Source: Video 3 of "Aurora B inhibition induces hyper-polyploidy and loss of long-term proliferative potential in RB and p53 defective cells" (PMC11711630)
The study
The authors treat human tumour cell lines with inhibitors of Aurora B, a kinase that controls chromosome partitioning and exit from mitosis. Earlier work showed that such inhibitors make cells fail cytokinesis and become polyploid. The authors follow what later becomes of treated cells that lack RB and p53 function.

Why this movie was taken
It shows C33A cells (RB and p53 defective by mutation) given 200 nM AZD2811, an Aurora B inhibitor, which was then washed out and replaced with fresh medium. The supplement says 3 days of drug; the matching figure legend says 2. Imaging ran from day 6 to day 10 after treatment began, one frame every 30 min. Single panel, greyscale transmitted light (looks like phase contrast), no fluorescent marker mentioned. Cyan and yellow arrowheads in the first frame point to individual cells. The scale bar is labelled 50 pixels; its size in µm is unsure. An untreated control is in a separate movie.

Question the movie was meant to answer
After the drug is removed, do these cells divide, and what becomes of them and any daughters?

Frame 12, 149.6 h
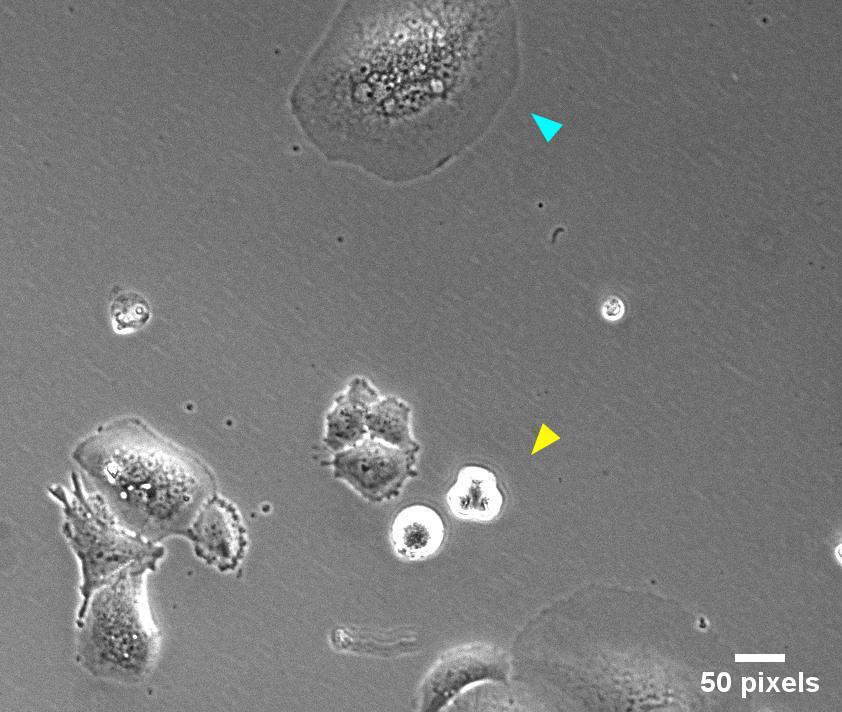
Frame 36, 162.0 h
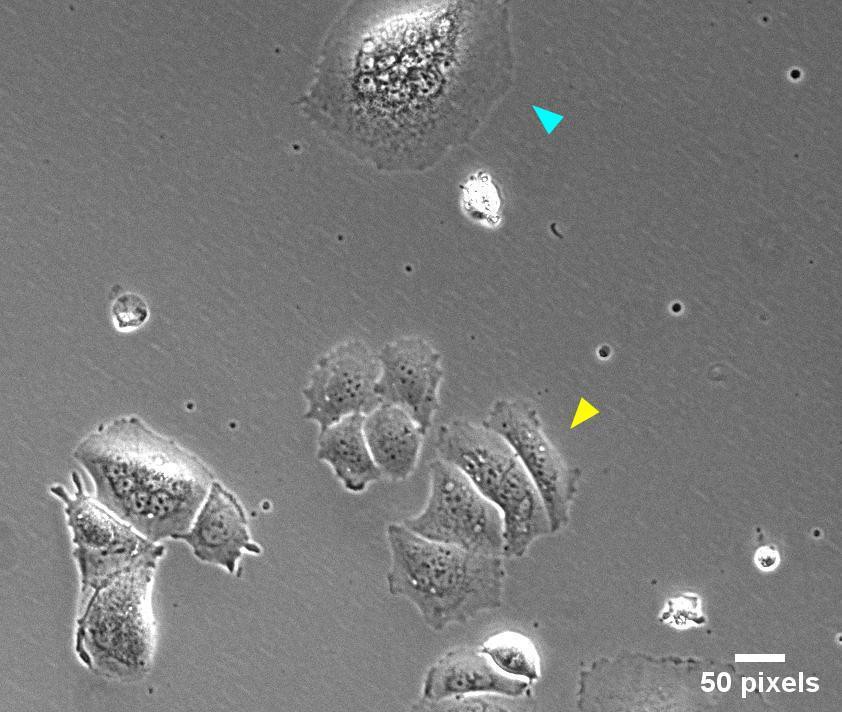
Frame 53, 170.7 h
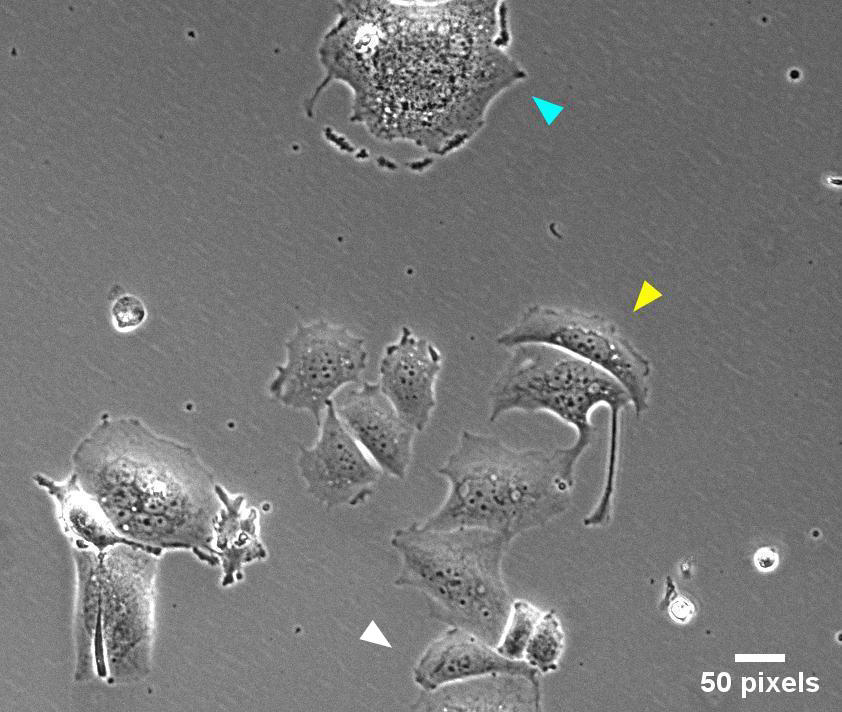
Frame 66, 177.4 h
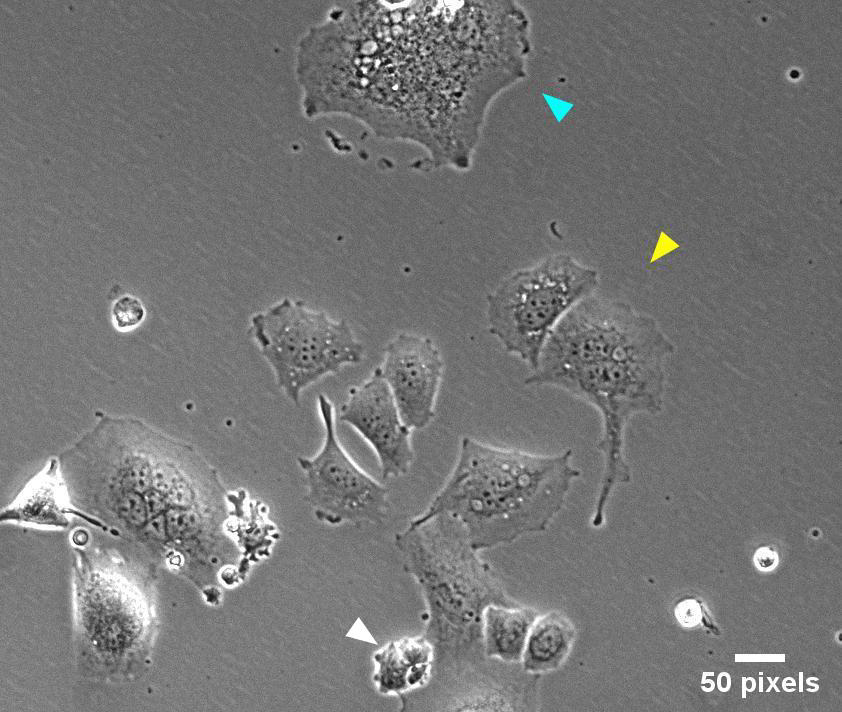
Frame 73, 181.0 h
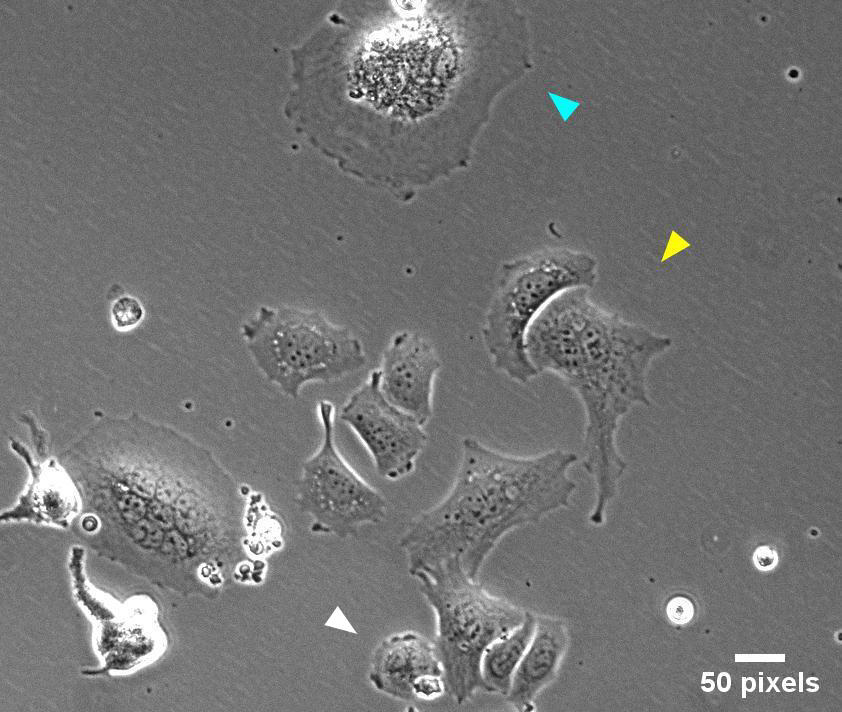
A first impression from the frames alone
The small, cleanly dividing cells stop cycling while the large, multipolar lineage keeps going. Frames: two apparently clean bipolar divisions (about 148 h and 156 h) leave four small, mononucleate-looking cells. None is seen to complete another division in the remaining 84-92 h. One rounds at about 215 h and is lost by 216.4 h. The isolated central cell slowly thickens and is lost by 232.8 h. The other two stay a touching pair to 240 h, the upper one becoming thick and refractile. Meanwhile the enlarged second marked cell's lineage enters mitosis repeatedly in the same dish. Established: small cells that divide in two are usually expected to outgrow polyploid cells with multipolar spindles, and the notes say untreated small cells mostly divide. Inference: looking normal in size and division need not mean fit. Hidden chromosome loss, p53/RB-independent arrest or a long S/G2 could leave them dormant. If general, the 'normal' survivors would not be the ones driving regrowth. Four cells in one field cannot establish this.

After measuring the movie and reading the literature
Small cells stall here but multiply elsewhere
After a cell-division drug was washed out, none of six small cells born from three clean two-way divisions in this movie completed another division, but two of the six appear to have tried, and in a sister movie both daughters of a clean division divided again within about 20 hours.

Cells without working RB and p53 become polyploid under Aurora B inhibition. The first reader noticed that, after washout, four small cells born by two tidy divisions seemed to stop while a large, three-way dividing lineage carried on. The cause cannot be tested here: the movie has no DNA or cell-cycle marker.

The lack of completed division is real: 0 of 4 cells in the remaining 84-92 h, or up to loss. One isolated cell shrinks to half its outlined area and vanishes at about 232 h; the final pair, one cell from each division, also contracts. But one of the four became a mitosis-like sphere about 59 h after birth before vanishing. It probably tried to divide; loss into the giant cell beside it is not excluded. So 'stop cycling' is too strong.

Rechecking turned up evidence against my own first reading that this was one family's accident. A lower-edge cell also divides in two, and neither daughter completes a division; one rounds about 50 h later and vanishes, the other thickens and is lost. In this field the count is therefore 0 of 6, with 2 of 6 rounding up. Larger neighbours do better but not cleanly: the marked lineage often collapses back, and its neighbour has one failed branch, two later two-way divisions and a final three-way split.

The rule fails in Movie 2, under the same treatment. I tracked a two-way division whose daughters, 2 of 2, divided again about 20 h later, one of them three ways; all three of those daughters then divided in two. Later, one relative rounded and vanished and three had not divided by the end of tracking. The surrounding small-cell colony grows. Division geometry therefore predicts fate poorly in these few cells, in either direction. Sizes overlap if magnification is equal.

My best reading is fate variation between families and fields, perhaps from damage or chromosome imbalance acquired during treatment. A field-wide effect is not excluded.

Fig. 3D shows the four cells without comment; Supplementary Fig. S3 shows a small-cell colony and Supplementary Fig. S4 many-pole spindles. The paper reports loss of long-term growth. The nearest opened study found daughters of bipolar tetraploid divisions fare better than those of multipolar ones. What remains new is modest: six failed daughters in one field, cause unknown.

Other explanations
1. First reader's rule, that small clean dividers as a class stop while multipolar lineages continue: about 8%. For: 0 of 6 in this field, while the marked and neighbouring larger lineages re-enter mitosis. In Movie 2, 3 of 3 daughters of a three-way division divide. Against: 2 of 2 daughters of a two-way division in Movie 2 divide again and a colony grows; in the main movie two-way daughters of the neighbour also divide.

2. Slow cycling with death or detachment in mitosis, not arrest: about 15%. For: 2 of 6 become mitosis-like spheres 50-59 h after birth. Against: the upper-left cell, the second lower-edge cell and the pair thicken or shrink without rounding cleanly.

3. Field effect (sparse cells, contact with giant cells, debris): about 12%. For: two families fail in one field; Movie 2 is denser. Against: the upper-left cell is isolated, and larger neighbours spread and divide. Not testable with one sparse field.

4. For the single loss at frame 142: engulfment or fusion with the giant cell, about 20%. For: its lamella covers the spot. Against: mitosis-like look at 140-141.

5. Tracking error: about 2% for the four cells; higher for the lower-edge pair, which touches the image edge and other cells.

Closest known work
- Nearest: PMC7250578 (opened, passages). Newly formed tetraploid DLD-1 cells: daughters of multipolar divisions die or arrest more than daughters of bipolar ones over 48 h; daughters inheriting too many centrosomes often arrest or die. Same: tracked daughter fate after failed cytokinesis. Differs: one cytokinesis failure, different drug and cells. What is left as new: only that in one field 0 of 6 two-way daughters succeed in RB/p53-defective cells after Aurora B inhibition.
- PMC11711630 (source, opened): same movie; reports loss of long-term growth but not these cells.
- PMC8035210 (opened, passages): multinucleate newborn cells fail to enter S phase whatever their p53 status, also after Aurora B inhibition; G1 arrest of micronucleated or misshapen nuclei was relieved by p53 knockdown. Differs: the four cells look mononucleate.
- PMC3248137 (not opened, search abstract): after tetraploidization by fusion, rare bipolar dividers stay stable.

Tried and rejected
- Missed division behind the 240 h pair: rejected.
- My first draft's claims withdrawn: that the stall was confined to one family (a second family shares it); that the neighbour divided cleanly for three generations (the last frames show a three-way split and one sister branch failed); that small two-way dividers are the ones that expand (the Movie 2 lineage includes a three-way division).
- Repeated or spliced frames: none, all files differ.
- Debris drift check: under 0.6 px to frame 100; later values (20-28 px) are not usable because the window content changes.
- Automatic area tracking failed while cells touched. Only one isolated cell and the pair's joint outline are used.
- Sizes in µm and against the control: not done; control bar 72 px for 50 µm, treated bars 50 px without µm.
- Movie 2 colony counts (4 to at least 35) are by eye, and cells join from outside the lineage.
- The automatic round-cell detector picks up floating debris, so it is used only for cells checked by eye.

